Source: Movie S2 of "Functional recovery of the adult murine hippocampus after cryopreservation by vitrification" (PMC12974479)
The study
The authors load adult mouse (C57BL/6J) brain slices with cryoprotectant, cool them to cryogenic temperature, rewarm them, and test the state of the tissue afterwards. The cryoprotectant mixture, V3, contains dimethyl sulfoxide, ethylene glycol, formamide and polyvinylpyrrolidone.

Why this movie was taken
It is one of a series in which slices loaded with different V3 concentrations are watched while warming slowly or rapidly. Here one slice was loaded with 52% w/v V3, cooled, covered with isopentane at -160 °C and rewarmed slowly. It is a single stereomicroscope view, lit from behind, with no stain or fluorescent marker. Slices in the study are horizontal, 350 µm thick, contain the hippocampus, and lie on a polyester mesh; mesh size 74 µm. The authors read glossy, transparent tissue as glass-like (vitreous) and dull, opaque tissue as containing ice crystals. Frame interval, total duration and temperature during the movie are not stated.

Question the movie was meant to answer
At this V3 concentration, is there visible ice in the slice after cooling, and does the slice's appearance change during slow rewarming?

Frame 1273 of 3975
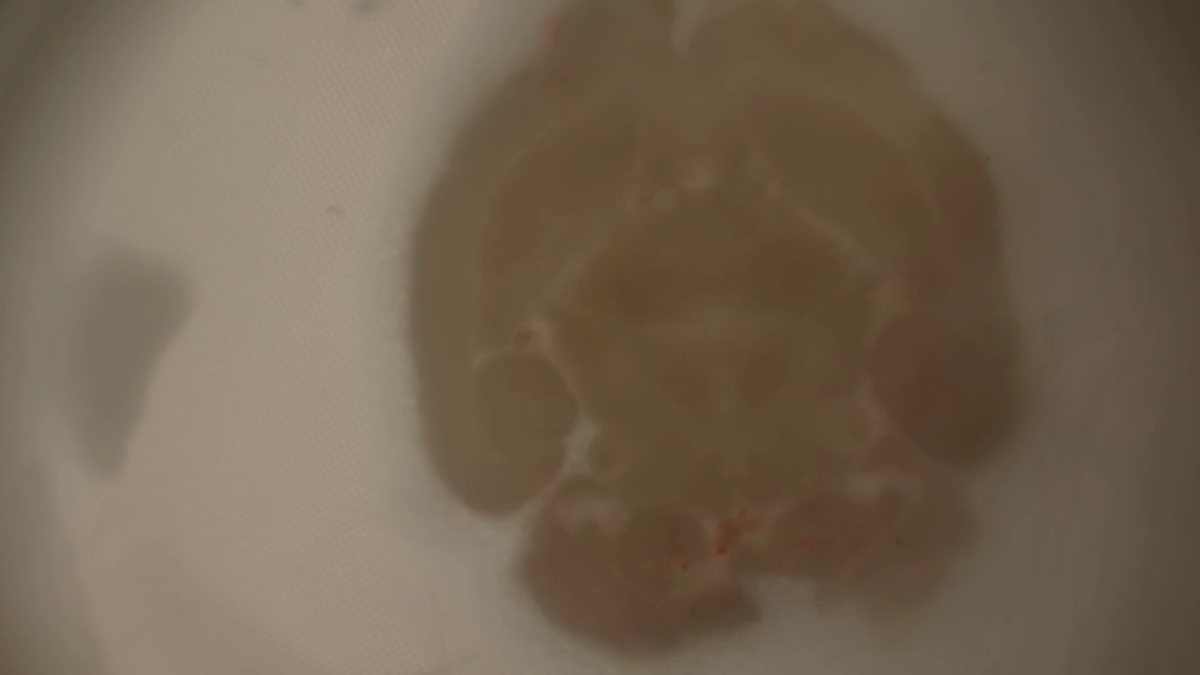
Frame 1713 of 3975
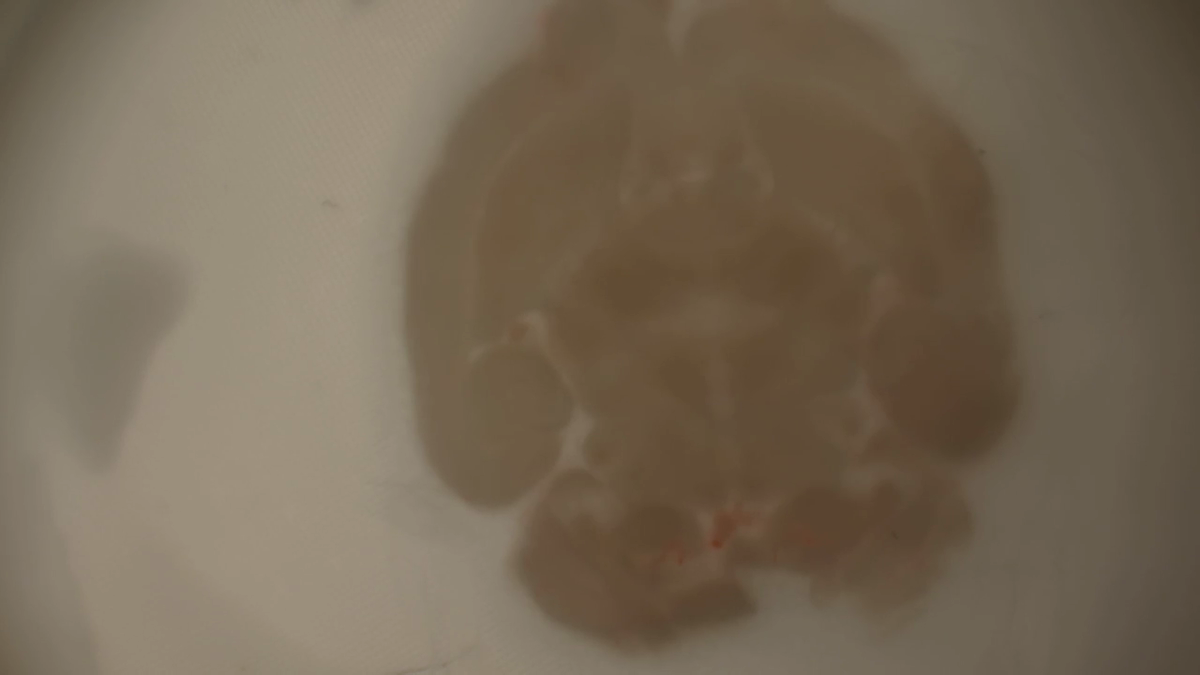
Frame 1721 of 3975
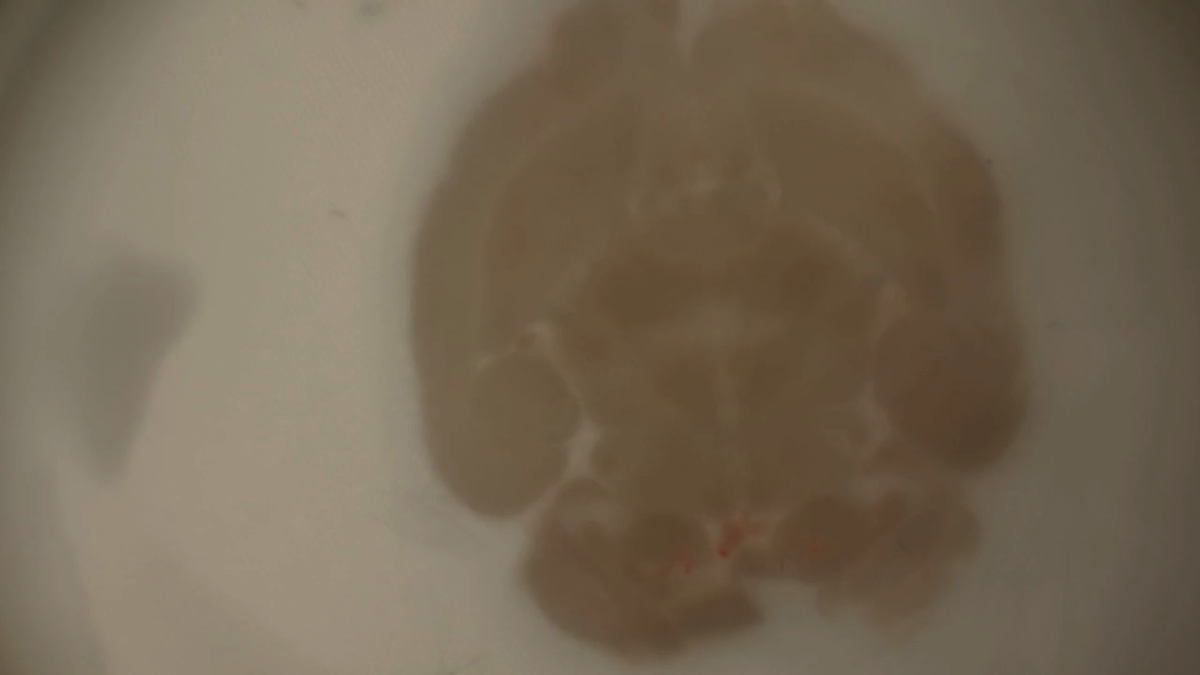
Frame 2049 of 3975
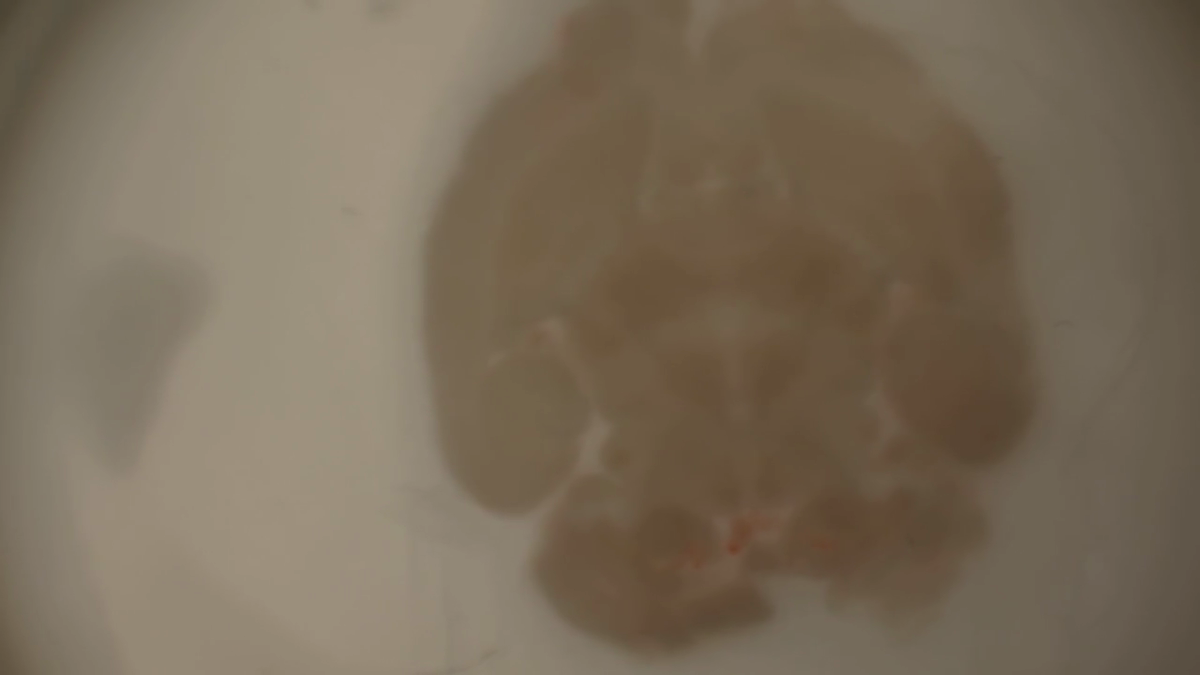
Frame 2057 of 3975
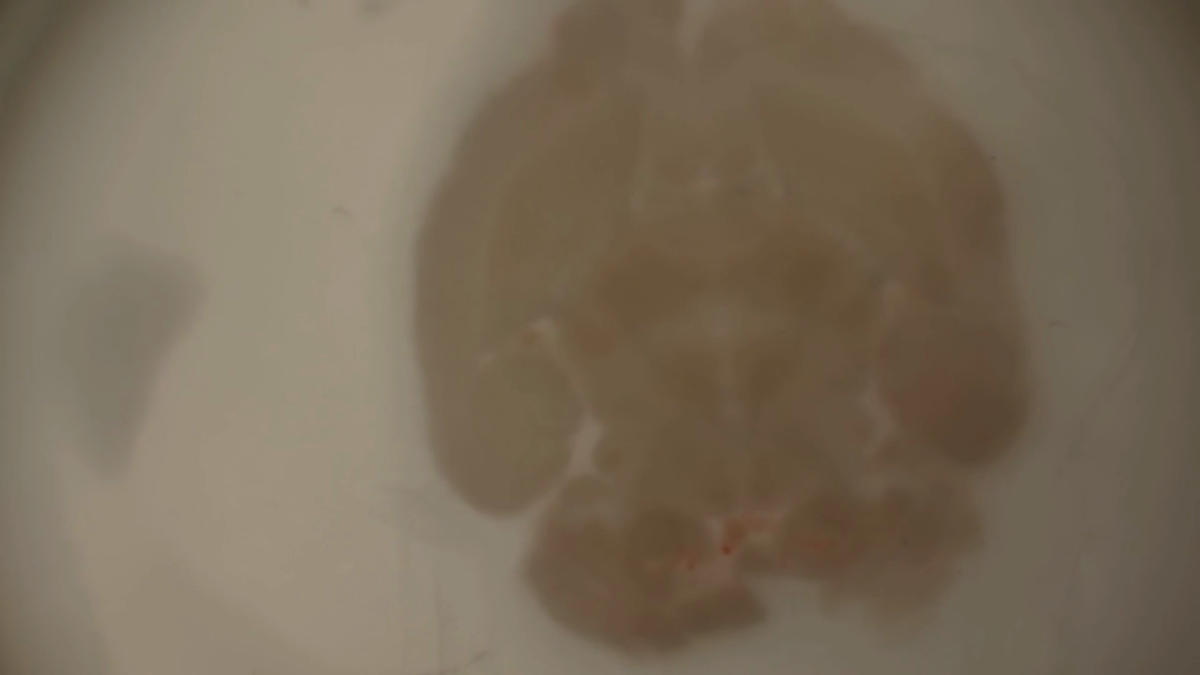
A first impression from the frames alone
White matter reverses from paler than grey matter to darker than grey matter. Seen: at peak opacity (about 1021-1361) a pale arc parallels the cortex and a pale border rings the first hippocampus. By 3137-3553 capsule, hippocampal border and striatal bundles are dark lines. Blur or lighting can hide a tract but should not invert it. Known: myelin is normally the darker tissue in transmitted light. Inference: grey matter temporarily scatters more than myelin because it holds more ice or ice of a more strongly scattering size, so tract contrast could be an internal, stain-free ice gauge.

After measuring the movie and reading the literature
Ice turns some brain fibre tracts pale
In five of five ice-filled mouse brain slices examined, at least one nerve-fibre tract looked paler than its surroundings while ice was present and darker after it melted, but this held cleanly for only 8 of 20 traced lines, and the three tracts traced in two slices with little or no ice stayed dark.

What could not be tested comes first: no movie records temperature, ice amount or ice size, each condition is one slice, and camera response is unknown. The cause is therefore inference. Nor is the effect general: across five frozen slices, 8 of 20 traced lines flip cleanly.

In ice-free slices lit from behind, myelinated tracts scatter more and look darker; OCT gives about 5 per mm in corpus callosum against 3 in cortex, and formamide clears fibres less well. In Movie S2 this order reverses at peak opacity in four lines. The external capsules are about +2% and later -1.7 and -2.8%; the internal capsule/stria bands go from +3.5 and +5.0 to about -2.4. Random arcs meet the same thresholds in only 0.3-0.6% of placements. The alvei fade or flip weakly and to one side, the midline does not flip, and part of the hippocampal border is ventricle.

Each of four other frozen slices has at least one clean flip. The best is S5 folium 1: dark while cold and largely transparent (-4.4), null as rewarming ice spreads, pale (+4.8), dark after thaw (-6.5); a second folium is weak and the third does not flip. S3 left alveus goes from +2.1 to -12.0, S1 right external capsule from +2.8 to -1.6, and one tract of the S12 0% slice from +3.6 to -3.0. Contrary results: S1 left capsule and both alvei, S12 0% right alveus, and S3 left capsule, where a dark line appears beside a lasting pale one.

With little or no ice, 0 of 3 tracts flip: two in the 65% slice warming beside the frozen one, one in the 59% slice. This argues against temperature alone.

Seen: tracts gain 0.78-0.90 of the attenuation grey matter gains. Inferred: they hold less ice because they hold less water. Differently sized ice or earlier melting remains open. Slow cryoprotectant uptake predicts the opposite.

As a gauge it is weak. Capsule contrast differs between darkening and clearing at equal opacity, although four other tracts differ little; in S5 contrast more than doubles while grey brightness barely changes.

Fig. S3 and S4 show pale arcs and Fig. S2 dark tracts with limited ice, but keyword searches found only whole-slice transparency described. Nine literature searches found no prior report.

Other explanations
1. Index matching by temperature alone. Against: ice-free tracts stay dark, 0 of 3 flip; S5 folia are dark while still cold. Temperatures are not recorded and slices differ. About 5%.

2. Adjacent structures. For: S3 external capsule and fimbria, S2 L alveus and the hippocampal ventricle. Against: four S2 tracts, S3 L alveus and S5 folium 1 flip on nearly the same line. Explains a substantial part of the failed lines; about 10% as the whole account.

3. Focus, haze or light. Blur nulls a line but does not readily invert it; random arcs rarely flip; pale and dark tracts coexist in S1. About 5%; it does affect the first 600 frames of S2.

4. Slow cryoprotectant uptake by white matter. Predicts more ice and extra darkening there; not needed, since the slice with 0% cryoprotectant also shows a flip in one tract. About 5%.

5. Same amount of ice but different size, or earlier melting, in tracts. Not excluded; rising contrast at steady grey brightness in S5 favours a timing or maturation effect. About 25%.

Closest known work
Nearest opened: PMC6393517 (by keyword). OCT of mouse brain slices: attenuation about 3.0 per mm in cortex and 5.0 in corpus callosum; formamide clearing leaves fibres with the shorter mean free path. Same: explains the ice-free polarity with a V3 ingredient. Left as new: its reversal by ice.

PMC13502592 (opened by keyword): fixed brains; slower cryoprotectant uptake and ice artefacts in white matter. Same: tissue-dependent freezing. Differs: CT and histology of fixed tissue, opposite naive prediction.

PMC12974479 (source, opened by keyword): same movies, opacity of whole slices only.

Search openings only: PMC7063473, PMC11996485 (anisotropic scattering of myelinated tissue); PMC7240938 (ice localisation by polarised light in plants).

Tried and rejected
- Unregistered traces gave offsets up to 12 px; replaced by stepwise registration (a check was a failed run).
- Fixed-offset readings in S3, S7 and S12 missed or lost tracts; repeated with registration or correct offsets.
- S3 external capsule and fimbria rejected as clean flips; S1 L external capsule and alvei counted as failures.
- 'All white matter reverses' rejected: 8 of 20 lines.
- Opacity as sole predictor: strong correlation on clearing (r 0.92-0.99), inconsistent between darkening and clearing in 2 of 6 tracts.
- Correction to my earlier version: nine literature searches, not seven; S7 is now measured.

